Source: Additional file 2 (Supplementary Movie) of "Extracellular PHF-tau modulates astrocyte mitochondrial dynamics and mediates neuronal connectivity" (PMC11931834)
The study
The authors grow 3D co-cultures of neurons and astrocytes from embryonic day 17 Wistar rat hippocampus on Matrigel, where cells form clusters called neurospheroids joined by neurite sheaths. At day 10 in vitro they add ePHF-tau: tau filaments isolated from the frontal cortex of Alzheimer's disease patients and combined with recombinant 2N4R tau. They then follow cells, synapses and mitochondria for three days.

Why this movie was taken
It follows aggregates added from outside at the edge of one neurospheroid. It is a single brightfield panel at 40×, with no fluorescent marker, so cell types and aggregates are not colour-coded. Frames are stated to be 4 min apart, but the number of distinct frames suggests about 10 min. The printed clock runs from 1.0 to 70.7 h; its zero is not defined, but is probably treatment. No scale bar or labels are visible in the frames supplied.

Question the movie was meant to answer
What happens to the added aggregates over three days, and how do nearby cells behave around them?

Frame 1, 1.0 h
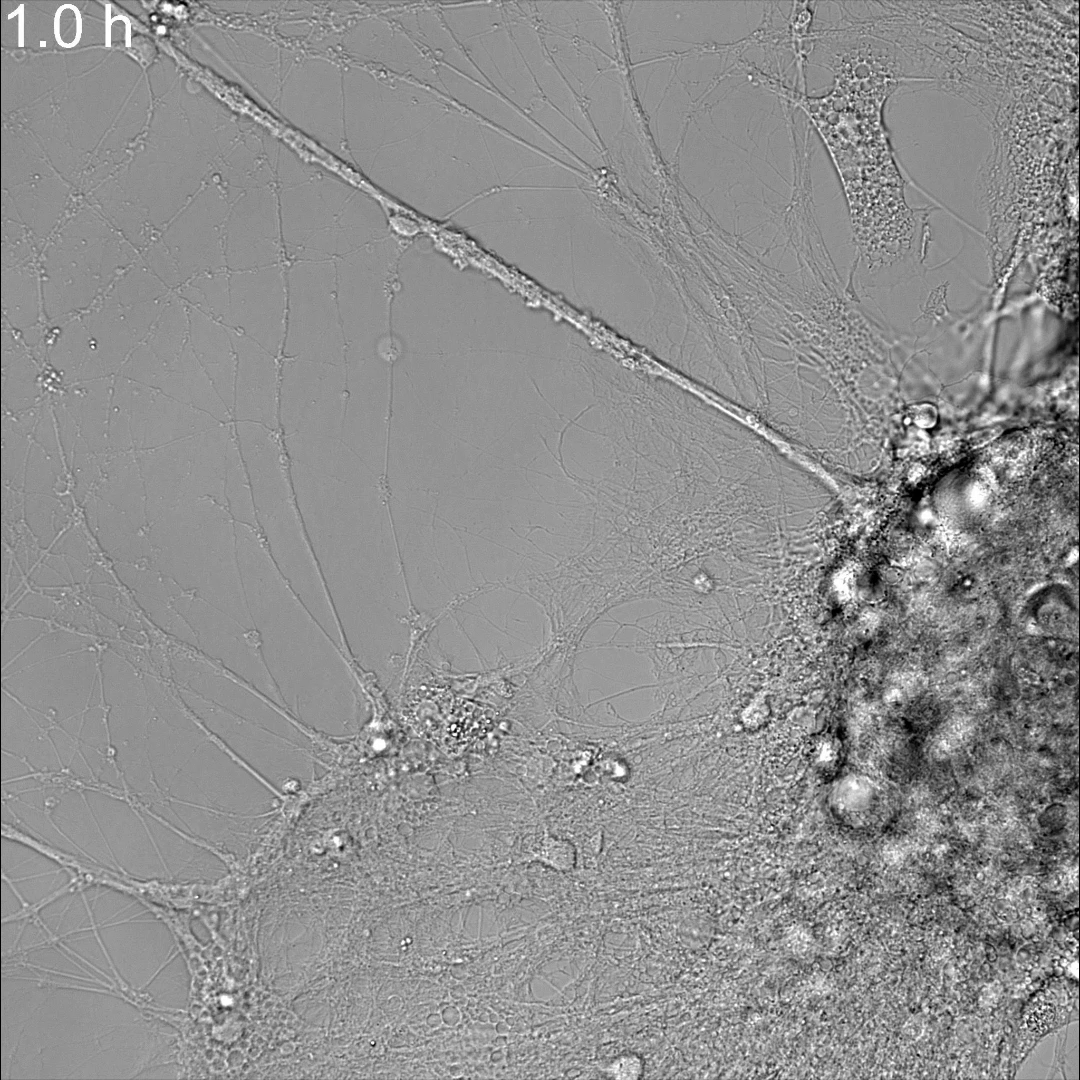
A neurospheroid is a small self-organised neural tissue: neurons and astrocytes pack into a mound and connect to other clusters through bundled neurites. Here the mound is too thick to resolve most individual cells, with rounded bodies bulging from its rim. It anchors a long, straight neurite sheath, probably under tension, with small swellings and attached material along it. Finer neurites branch across the Matrigel, and a dense mat of thin processes spreads from the mound's base. The flat, broad cells with foamy, vesicle-packed cytoplasm are probably astrocytes, which normally support synapses, buffer ions and transmitter, and take up debris.

Tau normally binds axonal microtubules; in Alzheimer's disease it assembles into filaments. Adding such filaments from outside tests whether cells bind, gather, ingest or degrade them, and whether neurites suffer. In other cultures both neurons and astrocytes internalise tau aggregates.

At 1.0 h, probably soon after treatment, the network is intact: the sheath is continuous and the fine neurites span open gaps. Beads on them could be ordinary varicosities, adhering particles or early damage. The dark granular cluster at a neurite junction beyond the mound could be added aggregate, debris or a vesicle-laden cell; without a label, one frame cannot decide, nor show uptake.

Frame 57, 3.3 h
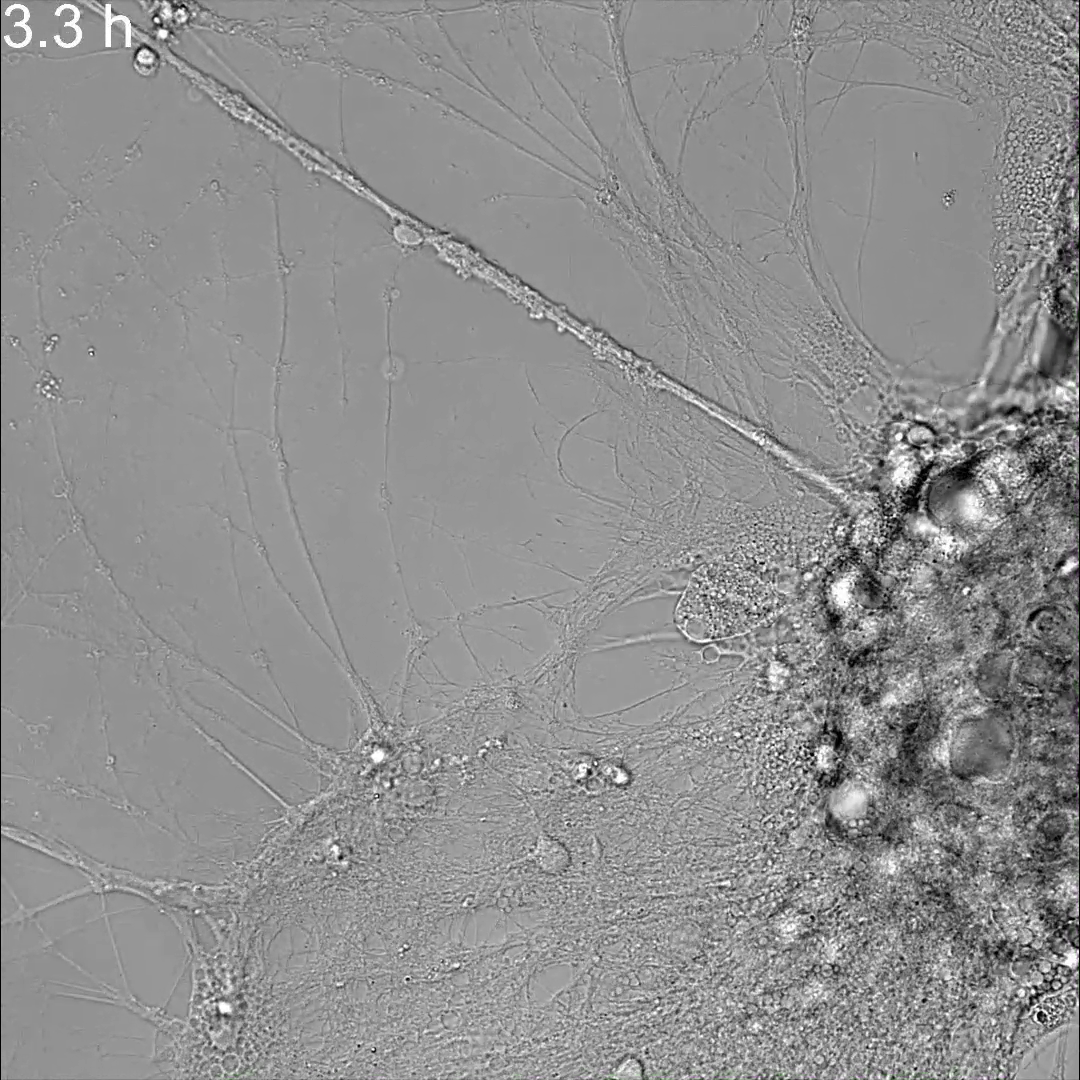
Vesicle-packed cells are patrolling the network, crawling over neurites and along the neurospheroid's edge. The foamy cell beyond the upper flank appears to travel about a body length to the mound within some 20 minutes, spread along its side, then enter the neighbouring gap. There it contracts into a smooth oval before flattening back against the mound by 3.3 h. Such quick switching between spreading and rounding suggests amoeboid movement driven by actin and myosin.

The dark cluster at the neurite junction also slides away along the tract, so it was probably a vesicle-laden cell, not a fixed aggregate. My earlier astrocyte label is less secure: this speed fits microglia or macrophage-like cells, which can persist in such cultures, but motile astrocytes cannot be excluded. The vesicles could hold ingested tau or debris, yet they were present at the start and no uptake is visible. The main sheath stays continuous, so this traffic has not broken it.

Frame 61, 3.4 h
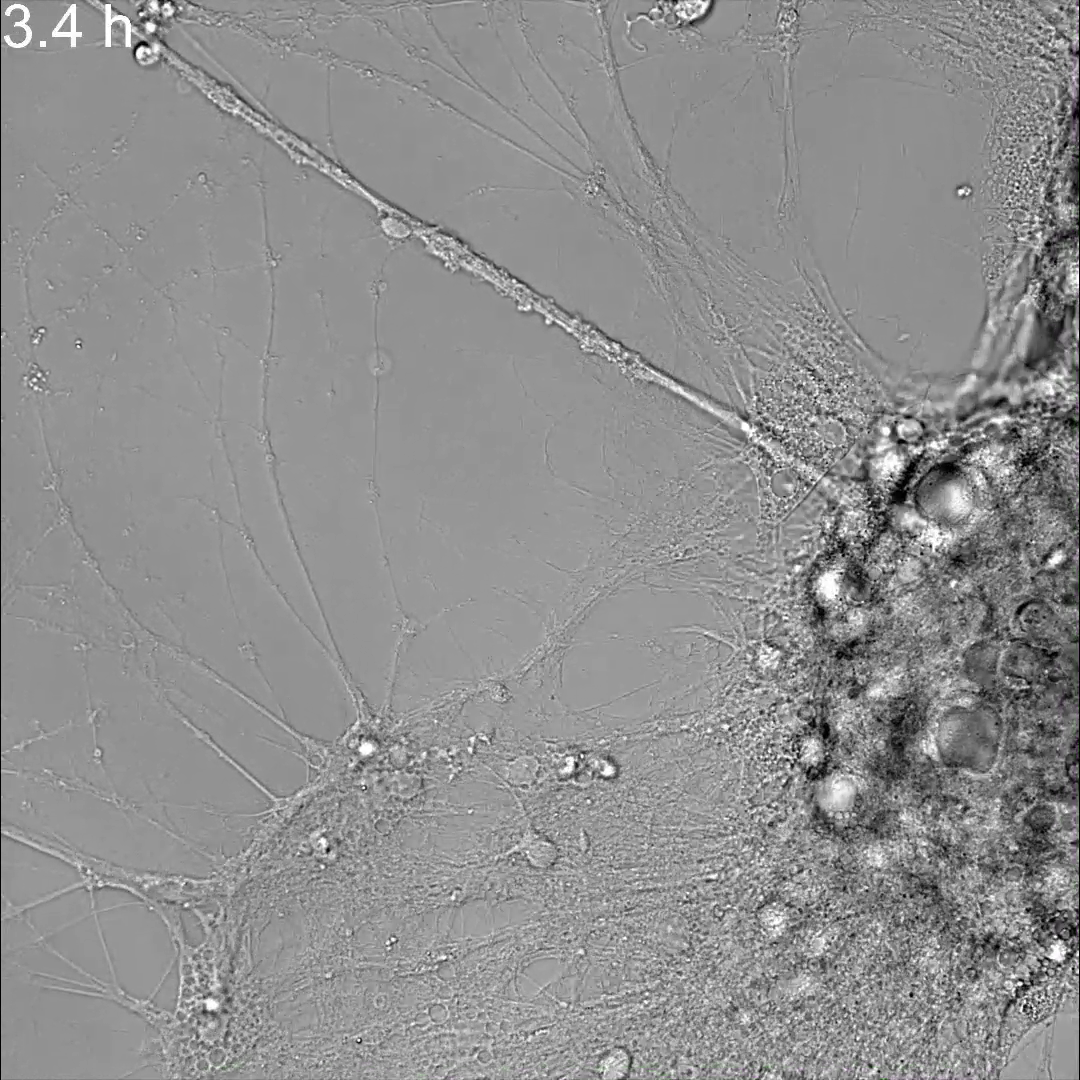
The motile foamy cell has probably crawled from the neurospheroid's flank to the base of the main neurite sheath. At 3.3 h it was spread against the mound behind a smooth, curved edge; by 3.4 h the gap and flank are empty, and a broad vesicle-packed cell lies across the sheath's base with a straight, taut edge, as expected when actin and myosin pull between adhesion points. I infer the link from vesicle content and timing; another foamy cell already near the sheath could have spread instead. If it is the same cell, several minutes sufficed, strengthening the microglia- or macrophage-like reading.

Fine neurites remain in the vacated gap, some splayed, so the cell left them deflected rather than stripped away. The sheath can be traced to the mound. The whole field jumps slightly in this step, so the dish may have been touched, and small neurite shifts here need not be biological. A small round body at the cell's edge has disappeared, but whether it was engulfed or displaced is unseen. A rounded cell trailing a curled process also appears at the upper border.

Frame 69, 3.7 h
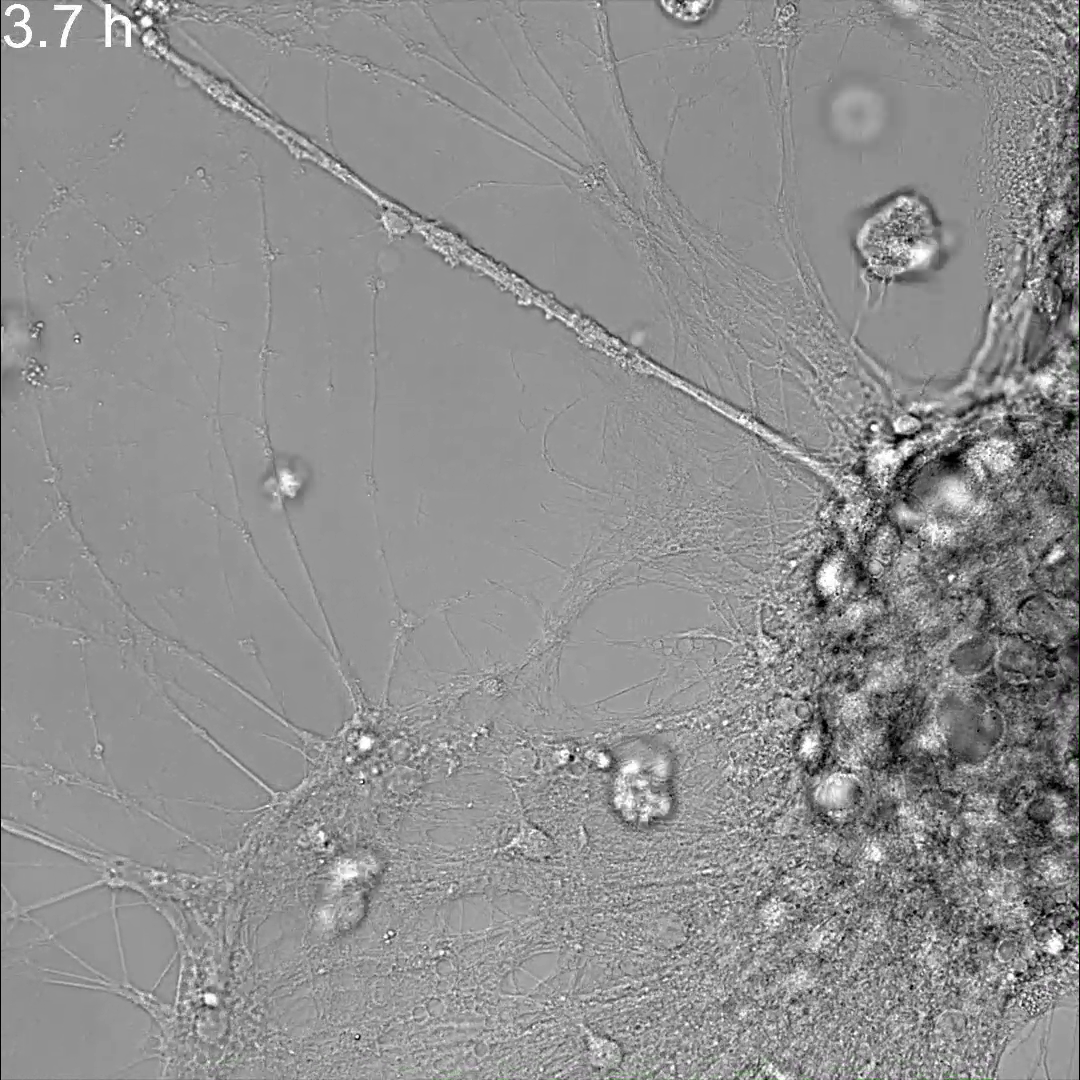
Tau aggregates have probably just been added. Within minutes, after 3.6 h, clumpy, refractile bodies appear at several separate places: beside the neurospheroid, over the neurite mat and at a fine neurite. Some are blurred, as expected of material still settling through the medium. Such a scattered, near-simultaneous arrival fits delivery from above better than growth or secretion by cells. The whole field also jumps slightly at 3.4 h and again at 3.7 h, as handling of the dish would cause. Dislodged debris, or aggregate stirred up from an earlier addition, could look similar. If this is the treatment, the earlier frames are a baseline, so I was probably wrong to place 1.0 h after treatment and to suggest that vesicles then held added tau.

The foamy cell had already left the sheath's base before the clumps arrived. It crawled into the upper gap, drawing out a long tail, then rounded up by 3.7 h, still tethered to the neurite bundle by thin retraction fibres. Disturbance by fluid addition could have caused this, but the cell rounds spontaneously too. Uptake is not visible, and the sheath remains continuous.

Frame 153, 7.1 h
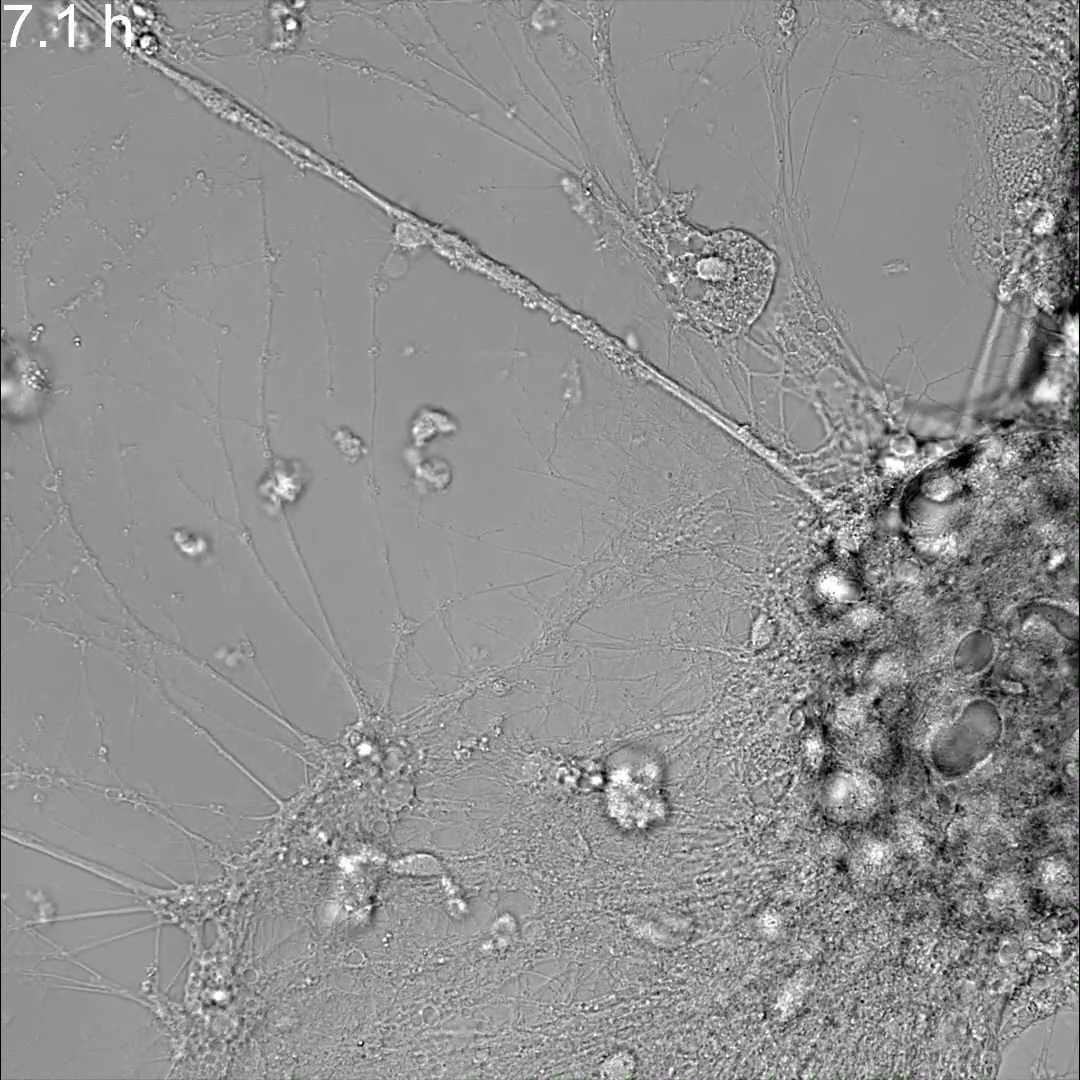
A small cell in the neurite mat is moving onto the aggregate, process first and body second. Its tapered leading process lengthens toward the large clump near the network junction from about 4.7 h and seems to touch its edge by about 5.4 h, while the body stays near its starting place. The body then slides along that process, lies against the clump by 6.6 h and bends between it and a smaller one by 7.1 h. This leading-process-then-soma advance resembles a migrating young neuron or glial precursor at least as much as microglia. The clump may attract or anchor the process, though it could simply be growing along the mat. Contact is likely, but uptake is not visible.

More clumps land between 3.7 and about 6.5 h, then mostly stay put, supporting settling and adhesion to Matrigel and neurites rather than growth.

Large foamy cells keep shuttling between the gap and the neurite bundle. By 7.1 h one has flattened there behind a broad, smooth lamella, its central oval probably the nucleus. None has visibly collected the large clumps. The main sheath and the fine neurites beneath clumps remain continuous, so nothing yet indicates rapid neurite loss.

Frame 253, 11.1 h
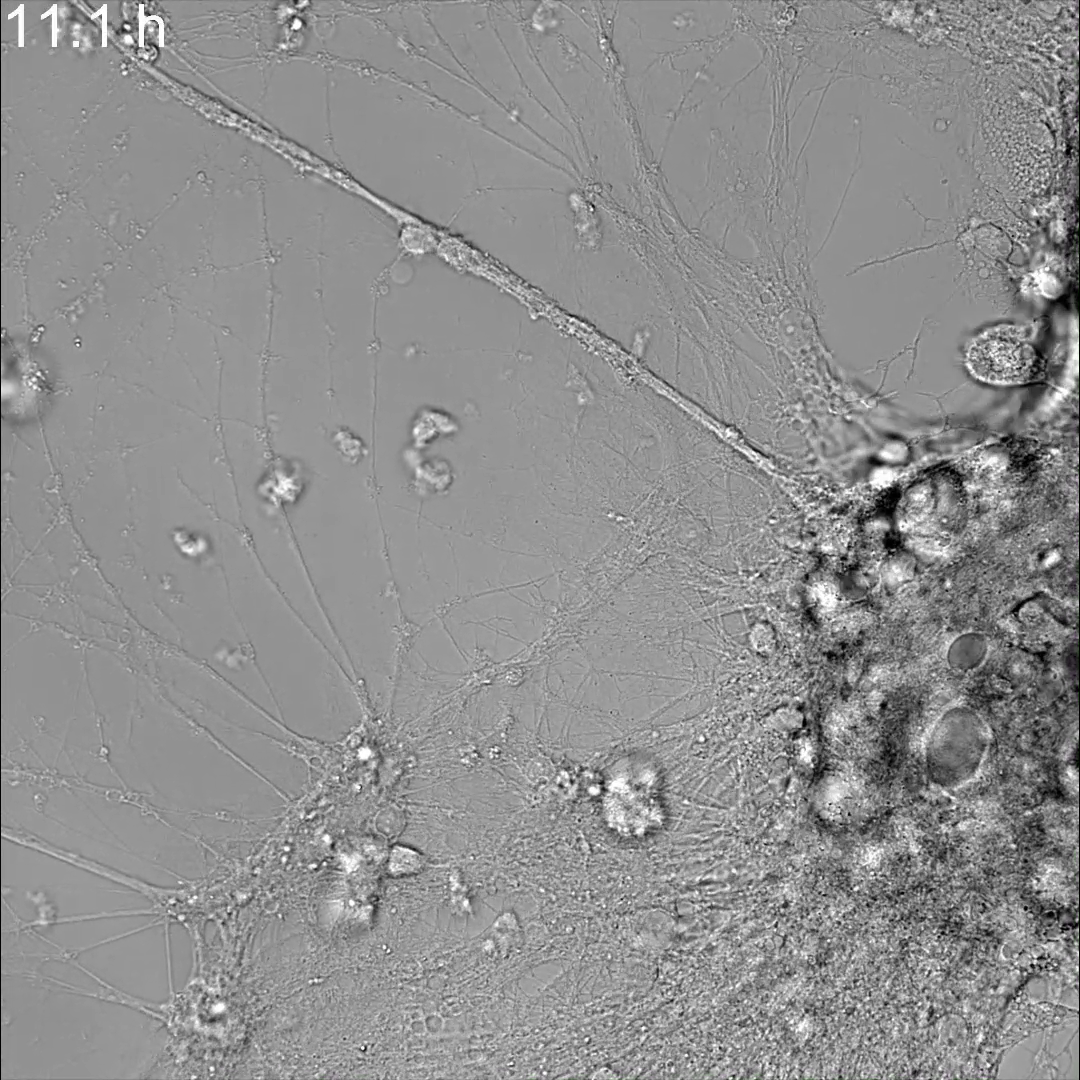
A large foamy cell has divided, so these vesicle-packed patrollers are proliferating. The flattened cell on the neurite bundle leaves it and rounds into a smooth sphere at the gap's edge by 7.7 h. It stays round for about half an hour, and by 8.3 h two smaller rounded cells lie joined in its place. The daughters respread and crawl apart, drawing out a thin bridge from 8.7 h that stretches across the gap to the mound and parts at about 9.4 h, as a late cytokinetic bridge would. A neuron would not do this; a macrophage-like cell, microglion or glial precursor could. Whether the aggregates encouraged division cannot be told. The bundle is vacated by 9.5 h, and a compact vesicle-packed cell occupies the gap's far flank at 11.1 h.

The neurites left behind form a smooth, curved margin, consistent with tension and mutual adhesion drawing them together. Growth also continues: a small cell emerging at the mound's rim sends a branching process into the gap from about 8.7 h, and a finer branched one stands at the bundle's foot.

The aggregates barely move. The smaller cell shortens against its large clump without visibly clearing it, so contact has lasted hours without proof of uptake. The main sheath remains continuous.

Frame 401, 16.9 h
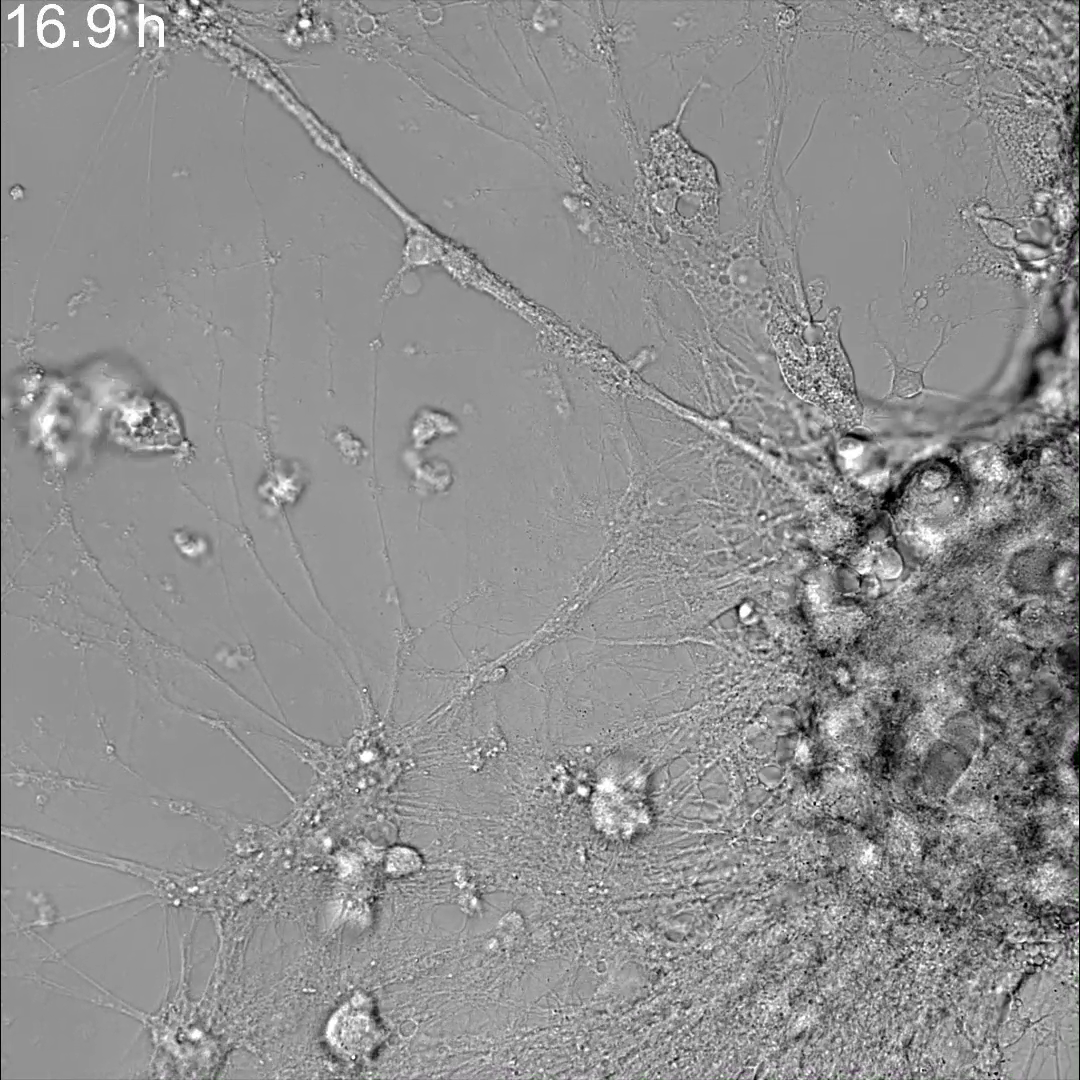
Foamy cells are now widely spread, and one has seized aggregate. At 14.1 h one lies on the sheath's outer end, one on the neurite bundle and one against the neurospheroid. A vesicle-packed cell lies off the sheath's end by 16.0 h, and at 16.6-16.9 h one grips the clump farthest from the mound and draws it into the open field. This is probably the same cell, and adhesion plus actomyosin traction would suffice; engulfment is not visible. The other open-field clumps stay put, so handling is patchy at best.

A compact, bright, rounded cell also enters the mat from beyond the field by about 13.9 h and creeps toward the clump near the junction.

Over this interval the sheath's outer part swings and bends, and beaded fine neurites along the foamy cell's route become sparse, either dragged aside or lost as it pulled. The sheath stays continuous. Elsewhere, a loose neurite fan tightens into a bundle, as adhesion and tension would produce.

A small round body at the neurospheroid's flank shrinks and turns refractile by about 14.5 h, possibly a dying cell. A small, branched cell appears at the foot of the gap by 16.4 h, where a fine branched process stood earlier, so that process may have been its own.

